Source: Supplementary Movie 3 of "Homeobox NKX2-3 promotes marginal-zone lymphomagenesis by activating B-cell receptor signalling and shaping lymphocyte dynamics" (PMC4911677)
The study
The authors made mice carrying a human NKX2-3 transgene (a homeobox transcription factor) driven in lymphocytes by the EμSRα enhancer, and compared their B cells with wild-type B cells.

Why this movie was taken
It is one of a set comparing B cells from mice of different ages; this one uses 18-month-old mice. Purified spleen B cells, wild-type (labelled with SNARF-1) and transgenic (labelled with CFSE), were mixed 1:1 and settled on an artificial planar lipid bilayer containing mouse ICAM-1. The caption mentions no chemokine. Left panel: differential interference contrast (DIC), showing cell shape. Right panel: interference reflection microscopy (IRM) of the same field, where dark patches show contact with the membrane. Overlaid dots and "dragon tail" tracks mark cells: red, wild-type; green, transgenic. Unmarked cells are not identified. The methods give one image every 8 s for 15 min, but this file has only 35 frames, so the real time per frame is unsure. No clock or scale bar is visible.

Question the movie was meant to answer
How do wild-type and transgenic B cells from mice of this age behave on an ICAM-1 membrane, in shape, contact and movement?

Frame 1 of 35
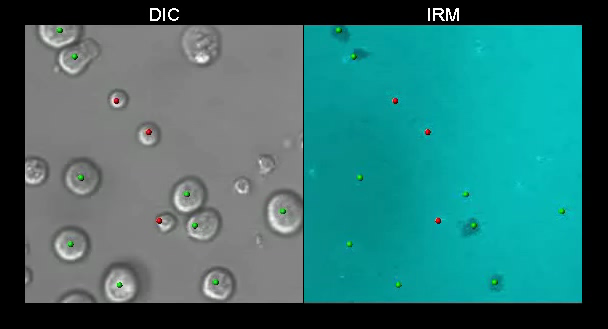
Each B cell here can grip the bilayer through the integrin LFA-1, which binds ICAM-1. From other work, chemokine or antigen-receptor signals shift LFA-1 to a high-affinity, clustered state, and actin polymerization then spreads the cell and can drive crawling. ICAM-1 diffuses in a fluid bilayer, so traction requires integrins coupled to the cytoskeleton. With no chemokine mentioned, the experiment probably probes how readily each genotype adheres, polarizes and moves from its own basal activation, and whether lymphocyte NKX2-3 expression changes that in old mice.

At the start, most cells are unpolarized and round. Four of the nine marked transgenic cells already hold close contacts, seen as dark IRM patches: two neighbouring cells at the field's edge, one in the central cluster and one near the lower border. One of the edge pair seems to extend a broad protrusion in DIC, with a contact reaching the same way, suggesting early polarization. The other five, and all three marked wild-type cells, show no clear dark patch, so they may be resting on the bilayer without tight adhesion. The transgenic cells are also much larger, nearly twice the wild-type diameter, which could reflect blast-like activation or transformation, though size alone cannot distinguish these. Three wild-type cells are a small sample, and movement cannot yet be judged.

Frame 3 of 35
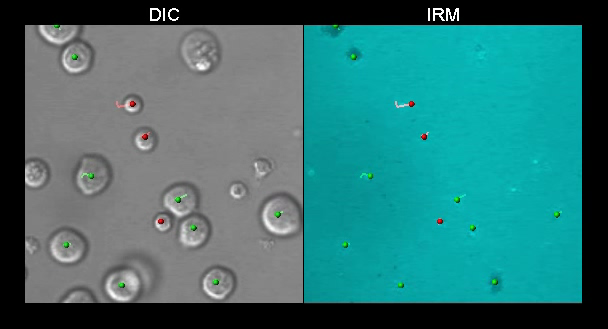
The transgenic B cells are making reversible contacts, and none has yet turned adhesion into sustained crawling. The edge cell keeps its broad protrusion into frame 2, then rounds up by frame 3, its elongated contact shrinking to a compact patch beneath the body. The protrusion I read as early polarization was therefore transient. The central transgenic cell's contact shrinks to a small lateral remnant, then vanishes. Turnover of LFA-1–ICAM-1 bonds, or weak coupling of LFA-1 to actin, could explain both retreats.

Contact seems to anchor cells: the edge cell and the one near the lower border keep patches and hardly move. By contrast, one round wild-type cell jumps about one diameter between frames 2 and 3 without a dark patch, so it probably drifted or rolled. Several other contact-free cells shift slightly in roughly the opposite direction, so no single current carries them all. One contact-free transgenic cell moves the same way as the wild-type jumper and becomes angular while shifting, so its cortex may be active without tight adhesion. Track length alone is not evidence of crawling.

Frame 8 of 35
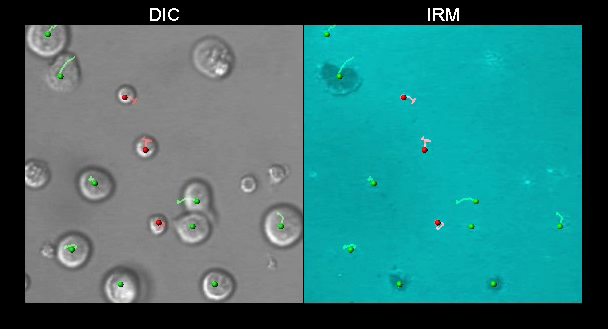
One transgenic B cell, the smaller of the edge pair, now converts adhesion into spreading and directed movement. Its compact contact enlarges from frame 4 onward while the body flattens in DIC; by frame 8 the contact is wider than the once-round cell. The whole footprint advances steadily away from its starting point, arguing against passive drift. Actin-driven lamellipodial growth, with LFA-1 bonds gripping ICAM-1, probably underlies this, and it revises my suggestion that contact mainly anchors cells.

Adhesion remains variable among transgenic cells. The edge cell's larger neighbour loses its patch by frame 8 while shifting in a similar direction, perhaps tugged along. One lower-border cell gains a contact at frame 8, while the other holds its patch and stays put.

The upper cell of the central pair becomes angular, extends a pointed process and shifts sideways without a dark footprint, so cortical activity can precede or bypass close adhesion. The three wild-type cells stay mostly round, lack clear contacts and largely double back, consistent with loose jostling.

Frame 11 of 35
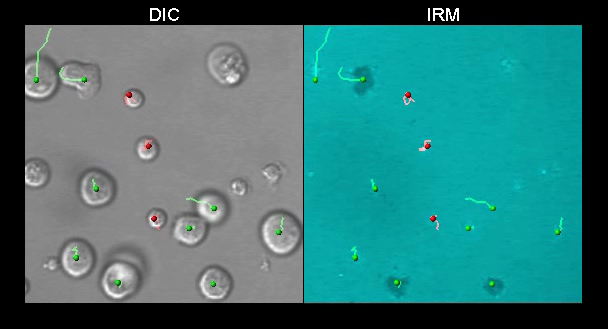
The transgenic crawler has polarized and turned sharply, which requires it to reorganize adhesion and argues against a simple ride on a current. Its broad footprint retracts over frames 9 to 10, trailing a narrow strip behind, and by frame 11 a smaller contact lies under a wide front while the narrow rear has no clear dark patch. Actin growth at the front, with actomyosin contraction and LFA-1 release at the rear, probably drives this.

Its larger neighbour stays round without a dark patch, yet travels about one diameter, fastest between frames 10 and 11, and ends beside the crawler's rear. Other cells do not share this movement, so a tether to the crawler is possible, as is local drift.

The two lower-border transgenic cells keep their contacts and stay nearly still, so adhesion alone does not commit a cell to crawling. In the central pair, the upper cell rounds up and blurs out of focus, so it has probably lifted off the bilayer while still leaning on its partner; its sideways travel is then not crawling on ICAM-1. The lower cell turns angular without clear contact. The three wild-type cells only jitter.

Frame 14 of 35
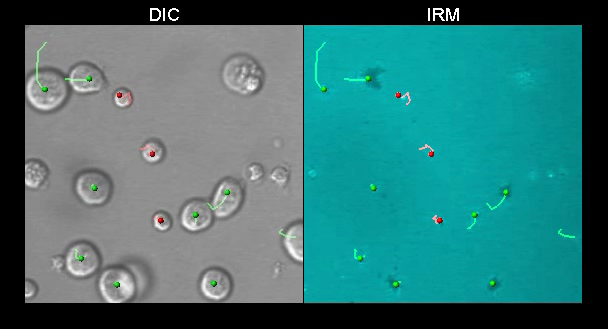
The upper cell of the central transgenic pair may be starting to polarize. It settles into focus at frame 12, lengthens through frames 13 and 14 away from its partner, and gains a small dark contact near its leading end by frame 14. LFA-1 gripping ICAM-1 at the front while actin pushes it forward would fit. However, an unmarked small body ahead moves almost in step, and several contact-free cells shift in a partly similar direction, so local flow or pushing could contribute. Its partner rounds up and follows without clear contact, perhaps pulled along.

The established crawler stalls: it throws out a pointed protrusion at frame 13, then becomes compact, its ragged footprint still reaching ahead of the body. Adhesion thus persists while advance pauses. The large neighbour also stops after frame 12, still touching it, consistent with a tether but not proof.

A large transgenic cell at the far border slips partly out of view and loses its marker by frame 14, having never shown a dark contact, so it was probably carried passively. The two lower-border cells stay put over smaller contacts. The three wild-type cells remain round, without clear contacts, and shift slightly in different directions.

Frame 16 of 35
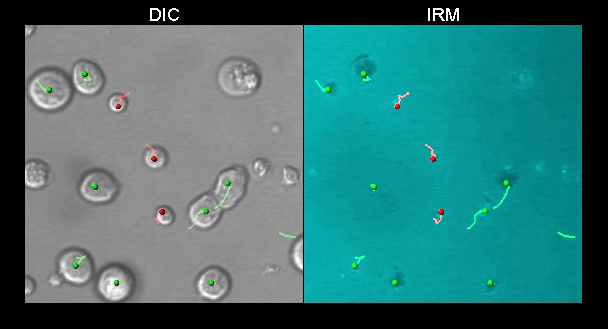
The upper cell of the central transgenic pair is now more convincingly polarized. Its small contact broadens steadily through frames 15 and 16 and stays beneath the leading end, while the body lengthens and the front bulges. Flow alone would not explain a growing front contact, so actin-driven protrusion stabilized by new LFA-1–ICAM-1 bonds probably contributes. Its partner, with no distinct patch, closes up behind it and tapers toward the junction, as expected if cell–cell adhesion is towing it. The unmarked small bodies ahead keep moving too, so some flow or pushing remains possible.

The crawler changes axis again. It rounds up at frame 15, then elongates roughly at right angles to its earlier heading, with its contact reorganized into a broad area and a dark arc beyond the new front. Its stall was therefore a reorientation, suggesting an unstable front without a fixed guidance cue. Its large neighbour barely moves but regains a small dark patch at frame 16, so it is beginning to grip the bilayer itself.

A contact-free transgenic cell becomes oval in place. The lower-border cells stay anchored, and the wild-type cells remain round, shifting in different directions without clear contacts.

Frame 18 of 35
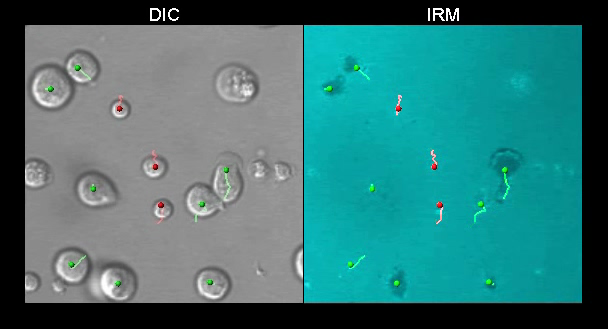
The upper cell of the central transgenic pair is now crawling. It swings its long axis and heading, then by frame 18 pushes a thin, flat sheet ahead of its body, over a broad contact with a dark front rim and a narrow trailing strip. This fits an actin-driven lamellipodium gripping ICAM-1 through LFA-1, with a rear still releasing. The unmarked bodies ahead no longer share its heading, so flow becomes a weaker explanation. Its partner still follows, though less far, and rounds up with a pointed tip at the junction, suggesting their adhesion is being stretched by the turn.

The earlier crawler loses its wide footprint and rounds up over a smaller contact, yet shifts further, so its frame 16 axis did not last. Its large neighbour's new patch grows nearly fourfold from frame 16, so adhesion is strengthening there while it weakens in the crawler. One lower-border cell enlarges its patch while staying put, and the formerly oval cell becomes teardrop-shaped without clear contact. Wild-type cells remain round, contact-free and shift in differing directions.

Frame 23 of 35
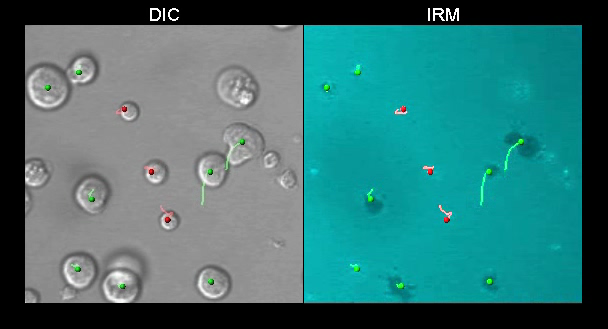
The upper cell of the central transgenic pair sustains its crawl, advancing about one cell length, and seems strong enough to tow its partner. A broad flat front persists over a wide, fan-shaped contact through frame 21; the cell then veers, and by frame 23 it is lobed over two dark areas. Competing actin-driven protrusions, each gripping ICAM-1 through LFA-1, could split the front and steer the turn. The partner's pointed tip disappears, and it follows at nearly the same pace, round and with at most a small contact late on. Their junction therefore held.

The original crawler loses its contact by frame 20 and rounds up, so motility is episodic. Its neighbour's patch shrinks by frame 23. Conversely, the teardrop cell, after changing shape repeatedly, gains a distinct contact over frames 22 to 23, so shape activity preceded close adhesion here.

The lower-border cells stay anchored. The wild-type cells remain round and contact-free, shifting and reversing without sustained headings.

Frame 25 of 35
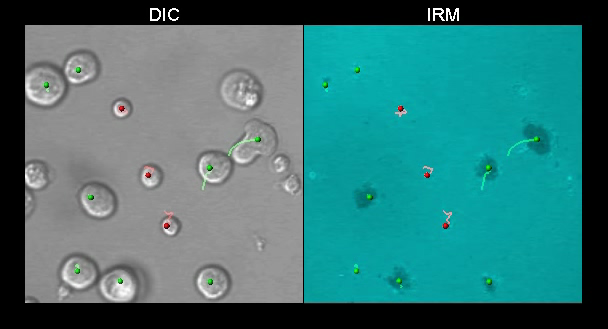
The lead cell of the central transgenic pair resolves its split front into one, and its partner now grips the bilayer for itself. The lead cell's two dark areas are joined at frame 24, with small separate contacts ahead of them, and form one broad footprint across its heading by frame 25. Actin-driven protrusion, with new LFA-1–ICAM-1 bonds filling in between the lobes, probably merged them. Its rear narrows back to the partner over no dark contact, as in a polarized cell whose trailing end has released.

The partner's small patch grows into a ragged footprint under its body, and the cell nearly stops while the leader advances. The pair's centres separate but the cells still touch, so the leader's rear is probably being stretched against an anchored partner; towing has weakened.

The former teardrop cell also widens its contact, elongating but barely travelling. The original crawler stays without clear contact, and its neighbour's patch is now faint. Wild-type cells still jitter, round and contact-free.

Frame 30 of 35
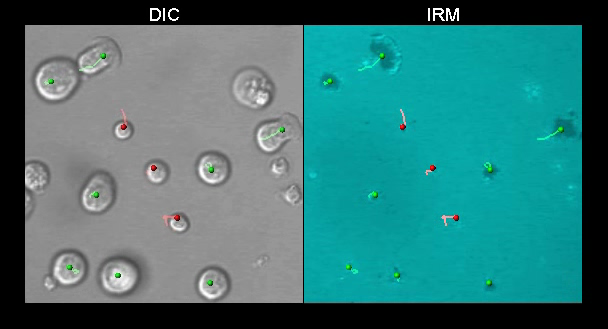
The smaller transgenic cell of the edge pair, the original crawler, re-adheres and crawls again, confirming that its motility is episodic. A flat margin appears at frame 26 before the contact expands from frame 27, so actin protrusion probably leads and LFA-1–ICAM-1 bonds then consolidate it. By frame 30 it is elongated behind a broad lamella, with a bright IRM rim suggesting a leading edge less closely apposed than the dark area behind. Its neighbour regains a patch and shifts only a little toward it, weak evidence for renewed towing.

The central pair separates over frames 26 to 27. The partner's footprint stays broad until then and only afterwards shrinks to about a third, so the junction gave way while the partner was still anchored; traction against it probably broke their adhesion. The leader crawls on with a flat front over its contact, and the partner rounds up.

The former teardrop cell keeps only a remnant of its contact at frame 28 and none by frame 29, but continues to change shape. The lower-border patches also fade, one vanishing at frame 28 and partly returning by frame 30, yet those cells barely move, so close contact cannot be all that holds them there. One wild-type cell travels more than a diameter, round and contact-free, probably drifting.

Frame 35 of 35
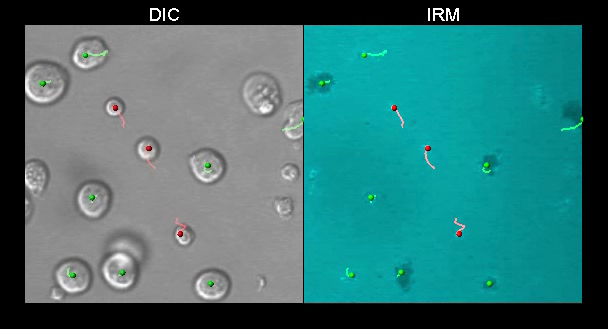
The edge pair separates by frame 32, as adhesion passes from one cell to the other. The crawler's lamella and contact shrink, leaving a small patch ahead of its body, then it rounds up without contact by frame 33 and slips backward. Its neighbour's ragged footprint grows over the same frames, nearly tripling by frame 33 before losing about a third, and that cell backs away slightly. The crawler probably lost LFA-1 grip at its front. Release of a tether could add to the neighbour's recoil, but neither backward shift need be active, because two contact-free wild-type cells also drift partly that way.

The central leader leaves the field still over a dark contact, the most persistent crawl seen, while its former partner re-adheres and turns angular but barely travels. The former teardrop cell extends and retracts a blunt protrusion without contact. One lower-border cell rebuilds a wide footprint beneath an out-of-focus body, probably an overlying cell. Pressure from above is unlikely to suffice, since such a body also overlay it in frames 3 to 5 without any contact.

Overall, transgenic cells adhere and change shape repeatedly, but only two clearly crawl. The three wild-type cells stay round and contact-free, though so few cannot establish a genotype difference.

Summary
B cells grip ICAM-1 through LFA-1; from other work, crawling needs those bonds coupled to actin growth at the front and released at the rear, as in T cells on ICAM-1, which trail a detached rear (PMC2994845). Four of nine marked transgenic cells held close contacts in frame 1; these formed, shrank and returned throughout. The smaller edge cell spread about sixfold by frame 8, polarized and turned by frame 11, reoriented at frames 15–16, lost contact by frame 20, and crawled again at frames 26–30 before rounding up by frame 33. The upper cell of the central pair lifted out of focus at frames 9–11, gained a front contact at frame 14, crawled from about frame 18 over a broad footprint, separated from its partner at frames 26–27 and left the field still adherent. Other transgenic cells changed shape, stayed anchored or, in one case, left the field without contact. The three wild-type cells stayed mostly round, without clear dark contacts, and jittered or drifted. Frames 1–35 span about 4.5 min if 8 s apart; companion captions say 15 min, which would put frames about 26 s apart.

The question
Partly. In this field, transgenic B cells are larger, adhere repeatedly and change shape, and two clearly crawl (frames 8–11 and 26–30 for one, 18–35 for the other). Most others contact without travelling, or shift without contact, so adhesion and motility are separable and heterogeneous. Wild-type cells form no clear contact and do not polarize; their paths nearly return to their starts, as in drift. The assay can reveal wild-type adhesion: some wild-type cells form dark contacts in the companion 12-month field without chemokine, where one spreads, and in the 18-month field with CXCL12. Here their markers could hide a small central patch. The contrast fits greater adhesive and motile activity in transgenic cells, and a review links NKX2-3 in human splenic marginal zone lymphoma to B-cell receptor signalling and raised integrin expression (PMC6966443). Three wild-type cells in one field still cannot establish a genotype effect. The movie cannot show an effect of age, a role for LFA-1, or viability.

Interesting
First, marked transgenic cells are about twice the wild-type diameter. The same ratio appears in the 18-month field with CXCL12, but the genotypes are nearly equal in the 6- and 12-month fields, so the enlargement may arise late. This could mean blast-like activation, transformation or a different B-cell subset. I am confident of the size difference here, but not its cause or age dependence. Flow cytometry at each age for size, activation, subset, cycle and clonality markers, with size-matched wild-type blasts on the bilayer, would test it.

Second, the central transgenic leader seems to tow its partner: their spacing stays nearly constant over frames 12–23, then widens as the partner grips the bilayer, and they part at frames 26–27. Contact-free cells show no clear shared direction of movement, so a uniform current is an unlikely cause. Activated T cells cluster through LFA-1 and ICAM-1 (PMC6143661), so the same adhesion between B cells is plausible. I am fairly confident for this pair, but not for the edge pair. Blocking LFA-1 or ICAM-1 on the cells, without blocking the bilayer ICAM-1, and plating at low density would test it.

Third, shape change and close contact are partly uncoupled: the former teardrop cell deforms before gaining contact and after losing it (frames 16–35). Cortical contractility may be intrinsically active. I am fairly sure of the pattern, not the mechanism. Live actin imaging, myosin inhibition and ICAM-1-free bilayers would test it.

